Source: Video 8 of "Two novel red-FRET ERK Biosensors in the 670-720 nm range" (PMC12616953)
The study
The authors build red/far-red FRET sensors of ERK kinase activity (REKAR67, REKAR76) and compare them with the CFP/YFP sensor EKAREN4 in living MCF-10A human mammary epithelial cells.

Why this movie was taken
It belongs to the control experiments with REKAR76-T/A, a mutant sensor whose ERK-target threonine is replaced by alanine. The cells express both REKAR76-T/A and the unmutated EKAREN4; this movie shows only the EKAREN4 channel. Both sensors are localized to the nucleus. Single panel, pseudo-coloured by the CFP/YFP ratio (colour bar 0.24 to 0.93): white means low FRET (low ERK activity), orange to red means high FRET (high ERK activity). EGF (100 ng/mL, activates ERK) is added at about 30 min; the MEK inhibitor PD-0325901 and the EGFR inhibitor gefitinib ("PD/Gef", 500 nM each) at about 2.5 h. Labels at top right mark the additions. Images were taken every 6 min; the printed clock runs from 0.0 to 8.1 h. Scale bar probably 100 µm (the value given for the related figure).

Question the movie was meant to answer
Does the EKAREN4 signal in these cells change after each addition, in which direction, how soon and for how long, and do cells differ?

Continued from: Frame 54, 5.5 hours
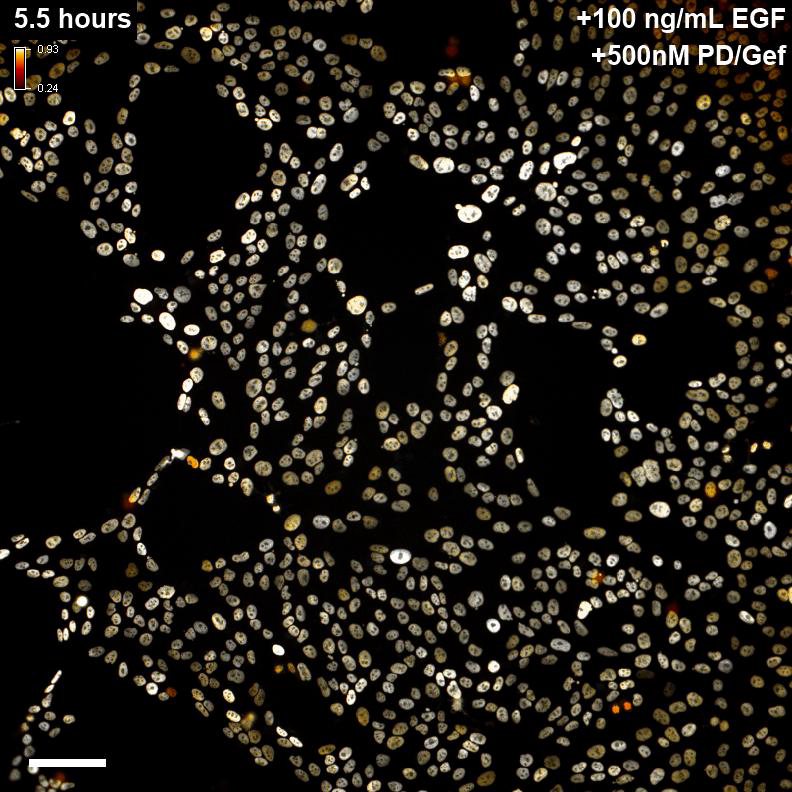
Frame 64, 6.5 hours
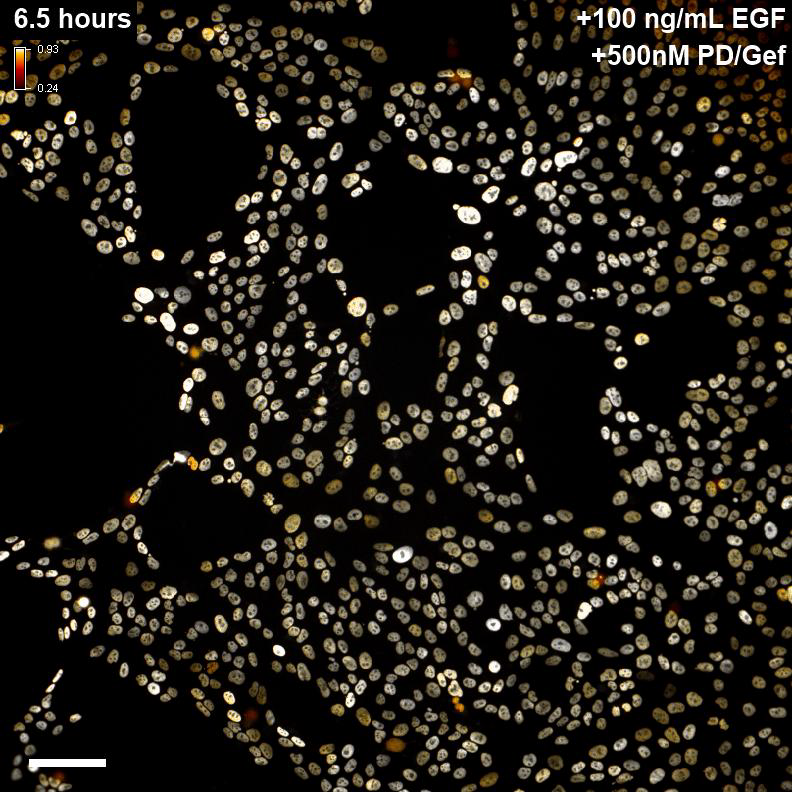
ERK output stays blocked across the sheets about 3.5 h after the double block, with no population rebound. The remaining FRET changes mostly track individual divisions.

The rounded cell in the strand left of the central gap falls to low FRET by about 5.8 h and resolves into two bodies by 6.0 h. A second cell lower in that strand loses its nucleolar spots and spreads its sensor at 5.8 h, compacts at high FRET by 6.0 h, pales by 6.4 h and is two low-FRET bodies at 6.5 h. A raised signal that drops just before the split fits CDK1 or another mitotic kinase acting on the sensor until anaphase, although rounding could contribute.

In the lower sheets, the elongated pale body becomes a high-FRET pair, confirming division. The older high pairs there fade by 6.5 h, so their post-mitotic signal lasts about an hour and is transient. The isolated high nucleus on the right stays whole, and its signal weakens from about 6.0 h as the high-ratio haze moves between it and its neighbour, so most of that signal came from material lying over the cell. A small nucleus beside the central gap rises gradually, perhaps before mitosis.

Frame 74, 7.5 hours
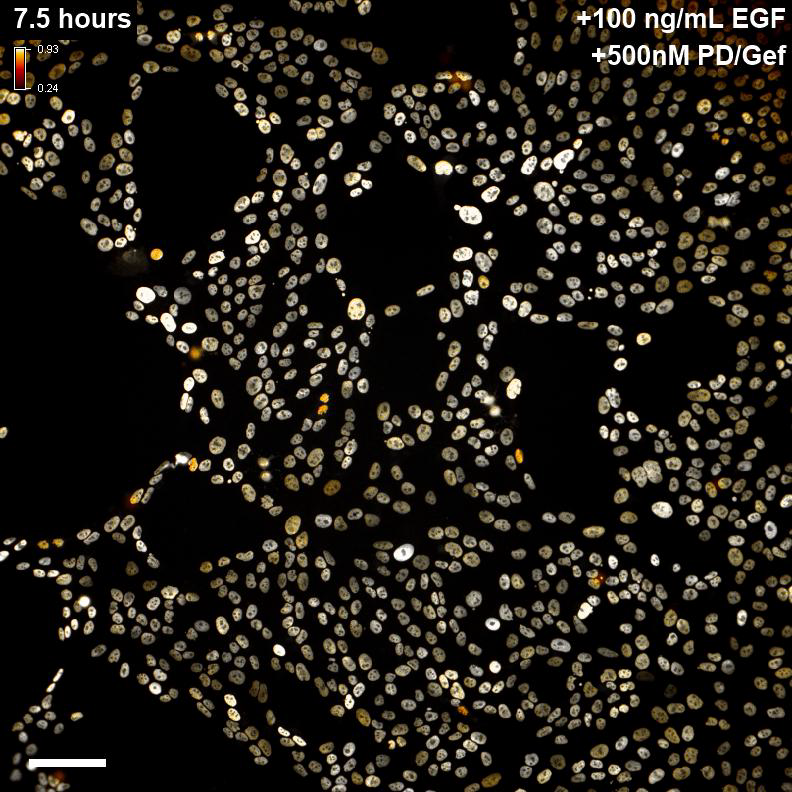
ERK output stays blocked across the sheets about 4.5 h after the double block, while cells keep driving FRET through division. One cell between the central and right-hand gaps and another in the lower part of the central strand spread their sensor by 6.7 h, as after nuclear envelope breakdown. Both compact at raised FRET by about 7.0 h, then become low-FRET pairs by 7.5 h; a cell in the upper-right sheet follows a similar course. This repeated drop at splitting fits a mitotic kinase, such as CDK1, that is shut off at anaphase.

The low-FRET pair already in the strand at 6.5 h rises by 6.8 h and stays high, with two separate nuclei. Daughters can therefore regain FRET without MEK/EGFR input. CDK1 is normally off by then, making sensor re-import or another kinase more likely.

Not every rise belongs to a division. A nucleus at the edge of the right-hand gap climbs from 6.7 h to a high level (ratio 0.92 to 0.85) without rounding, and the small nucleus beside the central gap remains raised without dividing, weakening my premitotic guess. These few cells may keep some ERK activity or report another kinase.

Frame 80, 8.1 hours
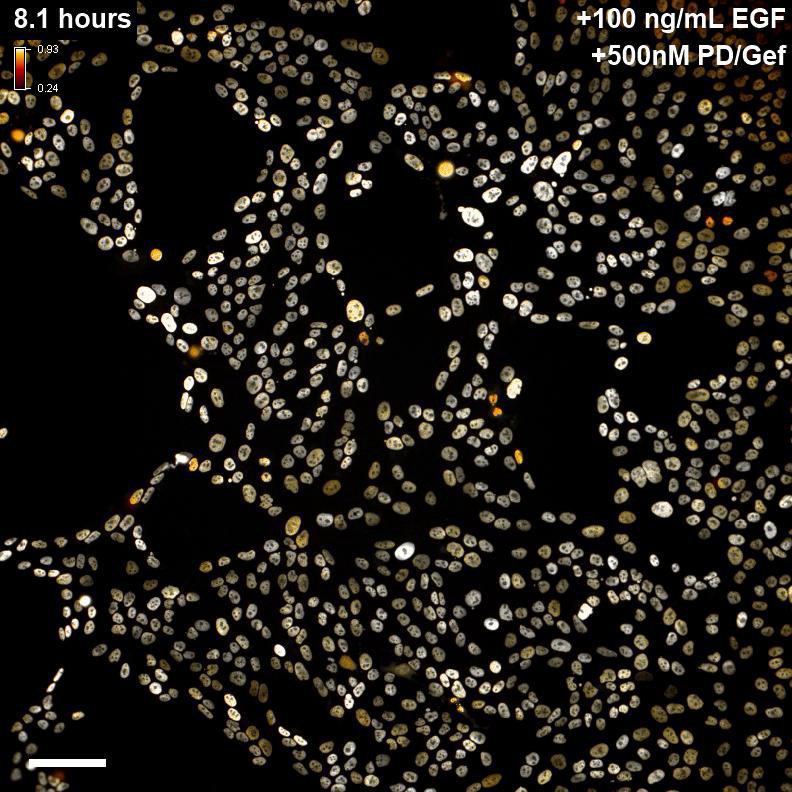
ERK output stays blocked to the end of the movie, about five hours after PD/Gef, with no population rebound and the upper-right offset intact. The control question is therefore answered for most cells: EKAREN4 reports a fast rise after EGF, partial adaptation, then rapid, lasting shutdown.

Division still overrides this in single cells. The pair between the central and right-hand gaps stays low until 7.7 h, rises at 7.8 h and is high by 7.9 h; the upper-right pair also turns high, and the lower strand pair rises more modestly. The older strand pair, high since 6.8 h, fades from about 7.7 h. This repeated, transient post-mitotic rise without MEK/EGFR input fits sensor re-import or another kinase.

At the top of the central gap, a cell spreads its sensor at 7.6 h, then rounds at raised FRET by 7.8 h, leaving a thinning process. It has not split, consistent with CDK1 still acting before anaphase, though rounding could contribute.

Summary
EGF binding to EGFR drives Ras, Raf, MEK and ERK; active ERK phosphorylates nuclear EKAREN4, phosphatases reverse this, and a lower CFP/YFP ratio reports the balance. Before EGF (0.0 to 0.5 h) most nuclei were at low FRET (typical ratio about 0.92), while about 3% switched up and 3% down, fitting sporadic ERK pulses. By 0.7 h nearly all nuclei had risen together, with no spreading front. FRET peaked at about 0.8 to 0.9 h (ratio about 0.64), then declined unevenly from about 1.0 h under continued EGF (about 0.85 by 2.9 h), probably through receptor internalisation, feedback and DUSPs. PD/Gef, labelled from 3.1 h, dropped most nuclei to low FRET by 3.2 to 3.4 h, and they stayed there to 8.1 h. The inhibited sheets are more uniformly quiet than at 0.0 h, so much of the basal activity probably also needed EGFR/MEK. Cells kept dividing under the block, with individual FRET rises around mitosis.

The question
The movie answers it clearly for direction and timing. EGF raises FRET within about 12 minutes in about 97% of 734 tracked nuclei (0.5 to 0.7 h) and in almost all by 0.8 h; the response then partly adapts but persists until inhibition (1.4, 2.1, 2.9 h). PD/Gef lowers FRET within minutes (3.1, 3.2 h), nearly completely by 3.4 h, and for about five hours (4.2 to 8.1 h). Cells differ in baseline, adaptation and mitotic signal, less in whether they respond. Ratios are read from the colour bar, so they are approximate, and the upper-right region carries an offset that is the same before EGF and after inhibition. This channel alone cannot show whether REKAR76-T/A stays silent; in the companion movie of that channel the typical ratio stays flat through both additions.

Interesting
First, several dividing cells under PD/Gef gain FRET at rounding, lose it as they split, and regain it for about an hour as daughters (4.4 to 8.1 h). Rounded cells read a similar intermediate level under EGF (1.6 to 1.9 h), so the level seems to depend little on ERK. In the companion movie, REKAR76-T/A stays flat through several of the same divisions, which argues for phosphorylation over rounding, though its fluorophores differ. CDK1 could act before anaphase, as proposed for another EKAR-type sensor (PMC6337290), but such sensors were later redesigned to weaken CDK1 recognition (PMC7615346), probably including EKAREN4. Sensor re-import or another kinase could explain the later rise. I am fairly sure of the pattern, less of the cause. An EKAREN4 T/A mutant, CDK1 inhibition and a chromatin marker would test it.

Second, large nuclei in sparse regions respond about one image later than the rest (0.7 h) and adapt slightly more slowly (to 2.5 h). Spreading, density or ploidy could alter EGFR signalling or feedback. The effect is small and confidence moderate; traces against density, DNA content and phospho-ERK staining would test it.

Third, nuclei beside two rounding cells rose before EGF (0.5 h). EGFR signalling links neighbours around apoptotic MCF-10A cells (PMC11308913), but these cells look mitotic, coincidence is quite possible and confidence is low. Testing would compare activation near many rounding cells with random positions, with and without ADAM17 inhibition.

